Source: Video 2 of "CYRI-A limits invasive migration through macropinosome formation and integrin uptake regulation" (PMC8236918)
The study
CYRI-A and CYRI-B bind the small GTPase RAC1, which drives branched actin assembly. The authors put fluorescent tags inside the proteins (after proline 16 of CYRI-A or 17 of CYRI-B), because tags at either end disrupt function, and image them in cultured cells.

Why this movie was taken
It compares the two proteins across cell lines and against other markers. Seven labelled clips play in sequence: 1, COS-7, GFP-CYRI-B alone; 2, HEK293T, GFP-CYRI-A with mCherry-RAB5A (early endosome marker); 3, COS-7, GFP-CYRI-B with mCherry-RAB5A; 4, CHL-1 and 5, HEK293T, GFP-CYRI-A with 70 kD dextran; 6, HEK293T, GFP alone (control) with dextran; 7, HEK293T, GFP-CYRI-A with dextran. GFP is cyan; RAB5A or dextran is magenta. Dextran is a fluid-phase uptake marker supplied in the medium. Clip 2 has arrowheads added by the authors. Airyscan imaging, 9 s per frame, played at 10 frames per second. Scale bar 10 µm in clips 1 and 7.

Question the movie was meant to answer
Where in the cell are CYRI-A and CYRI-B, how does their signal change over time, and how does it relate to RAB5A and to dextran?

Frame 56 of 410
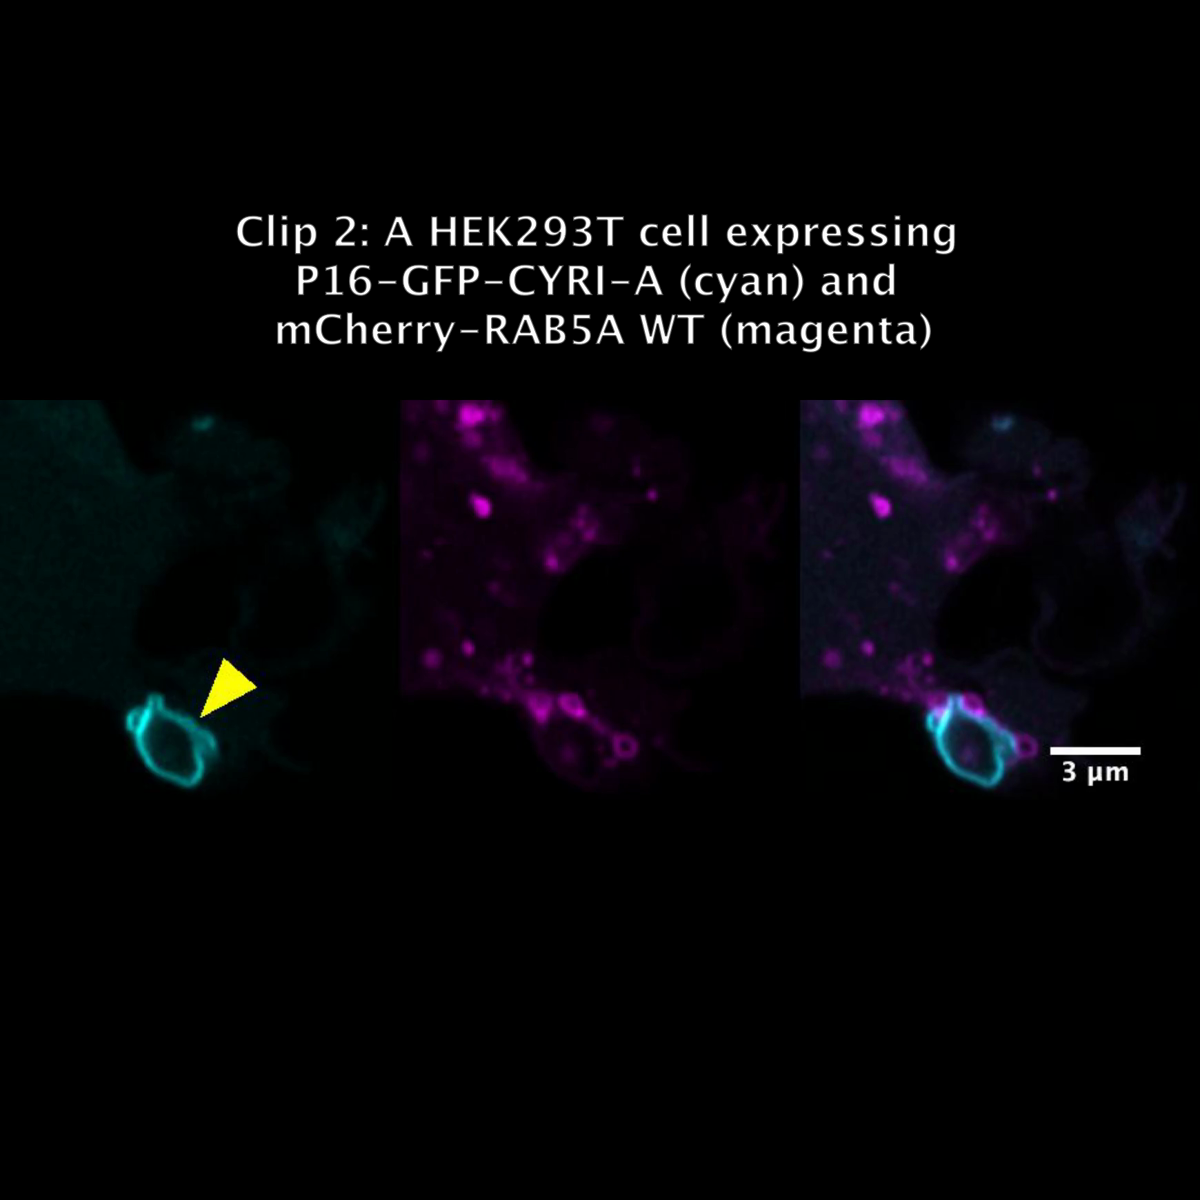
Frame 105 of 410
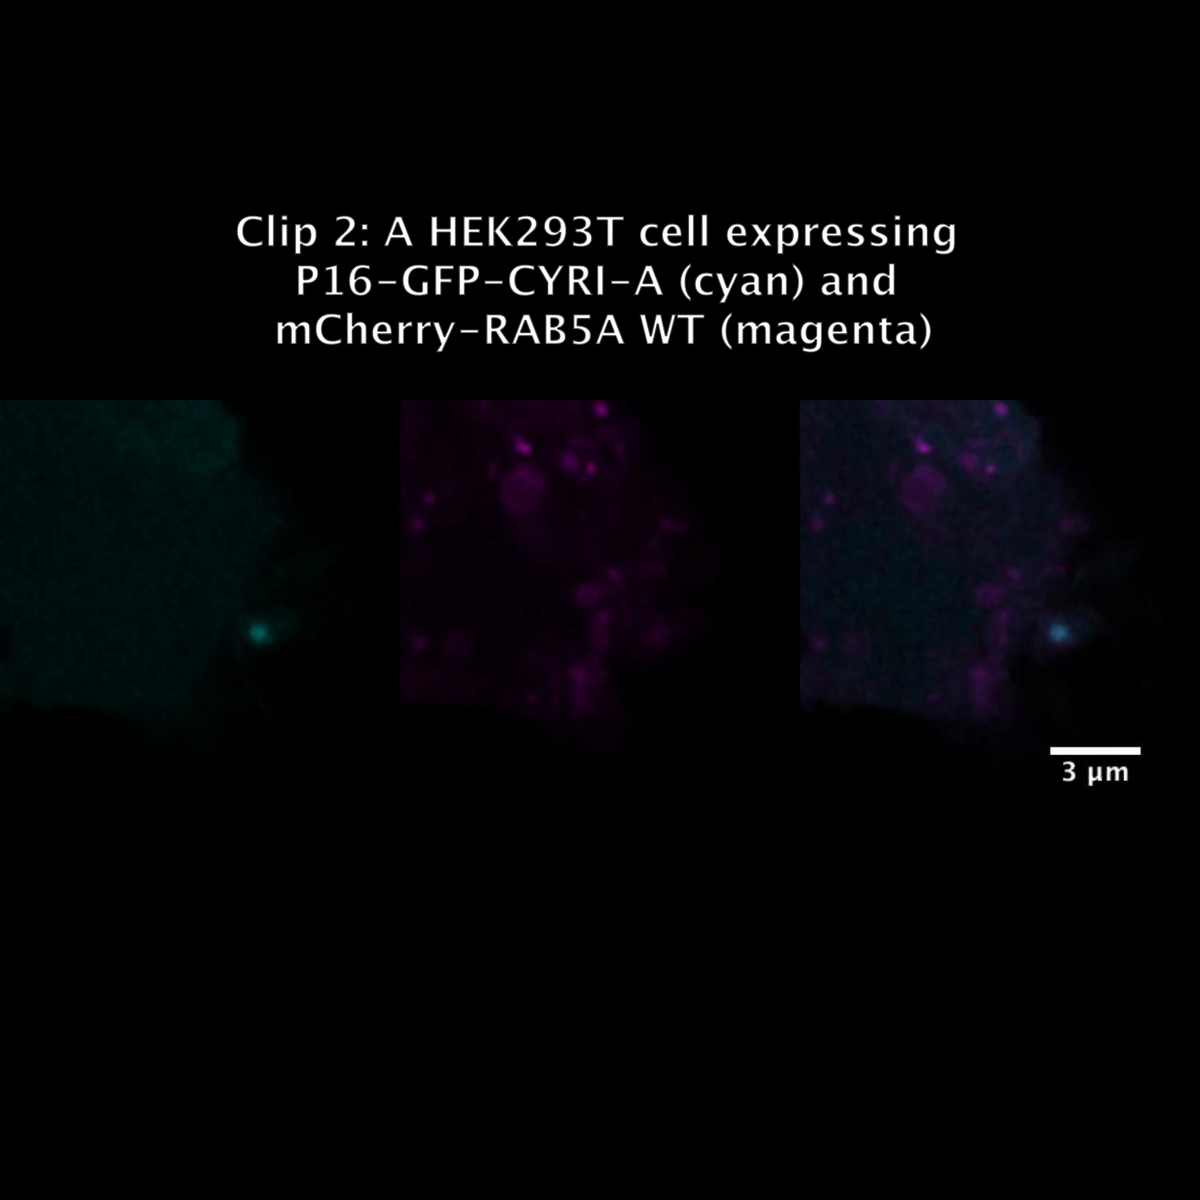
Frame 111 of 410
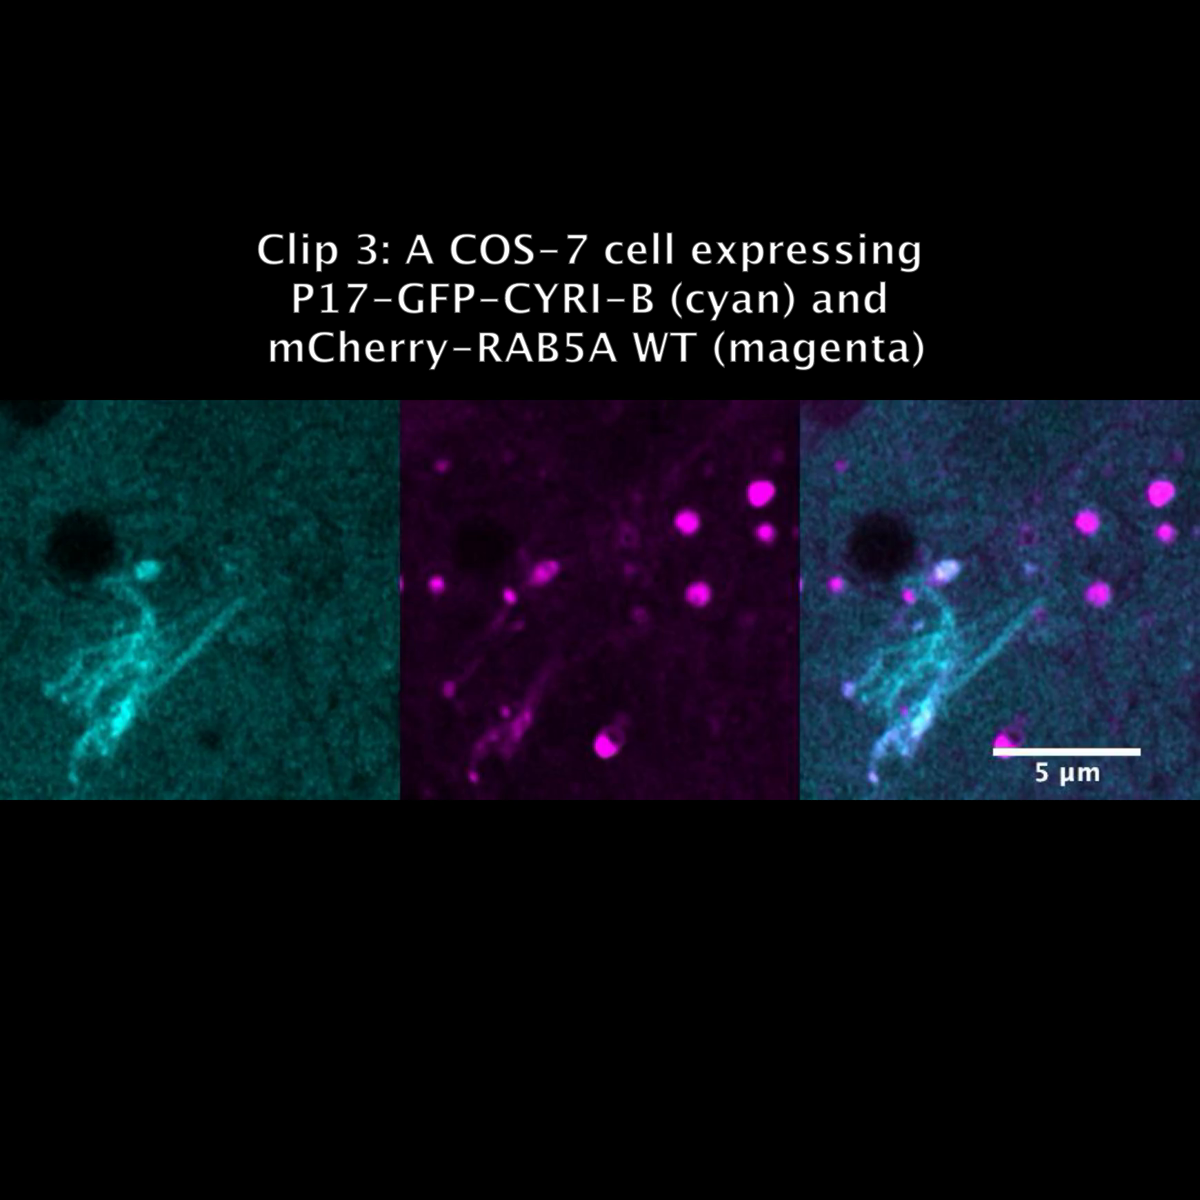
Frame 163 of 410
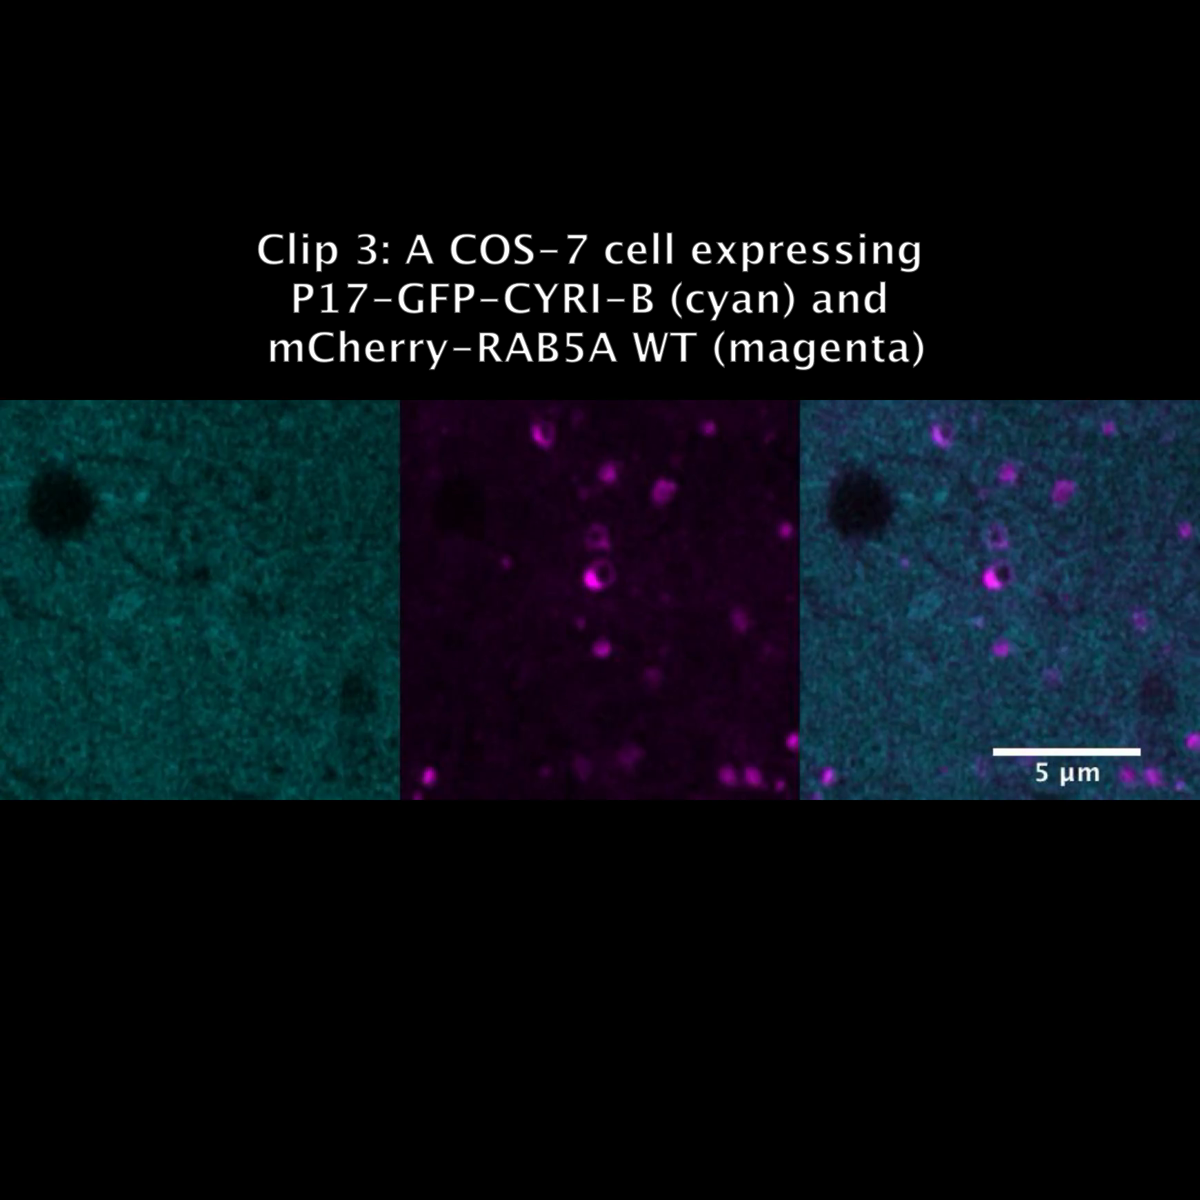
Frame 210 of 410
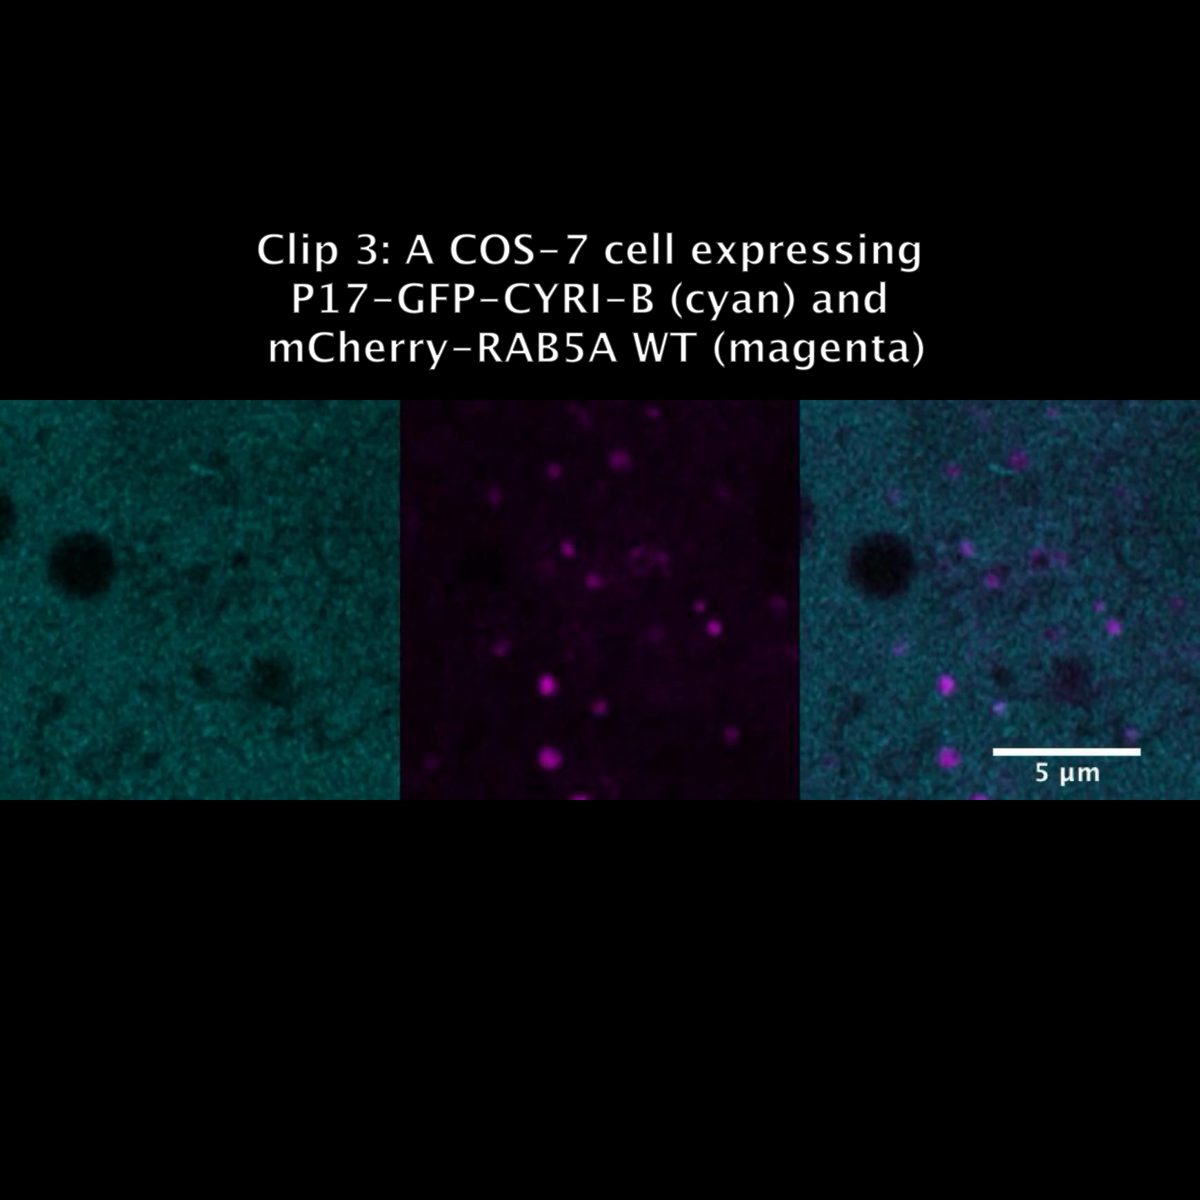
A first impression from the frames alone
A CYRI-B tubule network seems to convert into rounded RAB5A compartments. Seen: branched CYRI-B tubules are present at frames 111-129. By frame 141 they are replaced in the same area by round bodies carrying CYRI-B and RAB5A, and by frame 152 RAB5A remains with almost no CYRI-B coat. The notes record one ring arising at a branch point where RAB5A was already present. Established: macropinosomes usually start as cups and later send out tubules, so tubules becoming vesicles is the reverse of the usual order. Inference: the tubules may round up, fragment or drain into docked early endosomes, giving a tubular entry route into the RAB5 pathway. Departure from the focal plane followed by arrival of unrelated endosomes is the main alternative.

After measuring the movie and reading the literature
Some CYRI-B tubules round into RAB5A rings
In one monkey kidney cell, branched membrane tubes coated with CYRI-B disappear over about four minutes, and two of the four clear rings left behind, carrying CYRI-B and the early endosome marker RAB5A, can be followed back to a piece or a swelling of such a tube.

What cannot be tested comes first. This clip has one plane, one cell, 9 s steps, no fluid or surface marker and no perturbation. Continuity of membrane, entry from the surface, and cause are therefore untested.

What is seen: a bright, branched CYRI-B network is present at frame 111 and gone by about 145. Tubule length falls from about 31 um at frame 121 to 1.4 um at 141, while median cyan and the width of RAB5A spots stay steady, so bleaching or gross refocus does not explain it. The tubules carry RAB5A at 1.5-1.7 times background while still tubular, and crosstalk is excluded, though RAB5A level does not follow CYRI-B level.

At frame 138 there are nine CYRI-positive RAB5A detections, four of them clear rings. Two rings can be followed back. At lower left a double-labelled fragment separates by 114, is a rod at 115-118 and a ring by 122-124. At upper right a swelling on a RAB5A-bearing tubule is a tailed ring at 135-136 and tail-free from 137. A third ring, at the branch point the first reader noted, had a dim RAB5A ring beside it beforehand and nearly vanished at 134, so docking or fusion is possible. The fourth has no traced origin. One further irregular body traces to a rod.

Positive bodies lie on former tubule paths even when those near a current tubule are excluded (41 of 45 against 45 of 96). Detections repeat, and single frames reach significance against CYRI-negative bodies only at 135 and 137, of eight tested.

The wording 'network converts' is too wide. Double-positive bodies stay near ten per frame while tubules disappear and then decline. Most of the lost tubule is unaccounted for. The upper right ring loses CYRI-B within about two to three minutes while keeping RAB5A.

No second CYRI-B + RAB5A clip was found. In Video 3 clip 2, a CYRI-B cell by Fig. S3B, tubular compartments also break into round bodies; in Video 2 clip 1 and Video 9 clip 2 tubules persist. Conversion is not the rule.

Fig. S2F shows the branch-point event at 03:09-03:45 but the text says CYRI-B stays evenly distributed. A later CYRI-B paper reports tubules connected with vesicles and Rab5 arriving second. Rab5 endosomes from tubular invaginations are known in Drosophila. The idea is thus known; two followed examples with CYRI-B are what is left as new.

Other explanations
1. Tubules leave the plane and unrelated endosomes arrive. For: single plane; branch-point ring almost vanishes at 134; 1 of 4 rings and several bodies have no traced origin. Against: two continuous events, path enrichment, steady spot width. About 12% as the whole explanation; likely for part of the lost tubule.
2. RAB5A endosomes dock on or fuse with tubules. For: RAB5A ring at the branch point before CYRI-B rims it; bright RAB5A bodies touch rings. Against: the lower left fragment is double-labelled from the start. About 15% as the main route; probable for the branch-point ring.
3. Rings were endosomes first and the tubes are their recycling tubules withdrawing. For: tailed rings; tubulation is the usual order (PMC10212538); Fig. S3J and 4D show CYRI-A rings with tubes. Against: rod precedes ring at lower left. Not excluded at upper right; about 20%, overlapping with 2.
4. Bleaching, crosstalk, display scaling. Measured and against. Below 3%.
5. Vesiculation caused by illumination or RAB5A overexpression. For: the tubule network does not return. Against: tubules persist in clip 1, a cell without RAB5A. Untested; it would change the meaning, not the observation.

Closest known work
Nearest opened: PMC3753550 (keyword reading), Drosophila epithelium: tubular plasma membrane invaginations as platforms for de novo Rab5 endosomes, linked to dynamin and Rabankyrin-5. Same: tube to Rab5 body. Differs: fly, no CYRI.
PMC11219039 (opened): CYRI-B-p17-GFP in COS-7 knockout cells on vesicles and 'tubules that connect with the vesicles'; Rab5 about 50 s after internalisation. Differs: vesicles arise from cups; conversion not described in the passages read.
PMC8203412 (opened): premacropinosomes turn into Rab10 tubules that never acquire Rab5; opposite direction.
PMC10212538 (opened): CYRI review, early macropinosomes tubulate.
PMC4214196, PMC5537229, PMC7725609: search openings only; tubule vesiculation and tubular endocytosis.
LEFT AS NEW: two followed examples, in one mammalian cell, of CYRI-B tubule material becoming a RAB5A ring and, in one tracked ring, losing CYRI-B.

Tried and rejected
First spatial test used a mask over 43% of the field and was uninformative; for frames 139-143 it gave p = 0.50. Second used a calibrated mask but could be biased by tubule remnants and repeated detections; re-run in a check with remnants excluded and frame by frame, where most single frames are not significant. The automatic ring criterion found no rings even where visible and is not used. Tracking failed for the branch-point ring before 135 and after 143 and hopped for the lower ring at some frames; not used. Earlier wording 'at least three rings' withdrawn: two are followed. The isoform doubt over V3 clip 2 is resolved by Fig. S3B (CYRI-B).

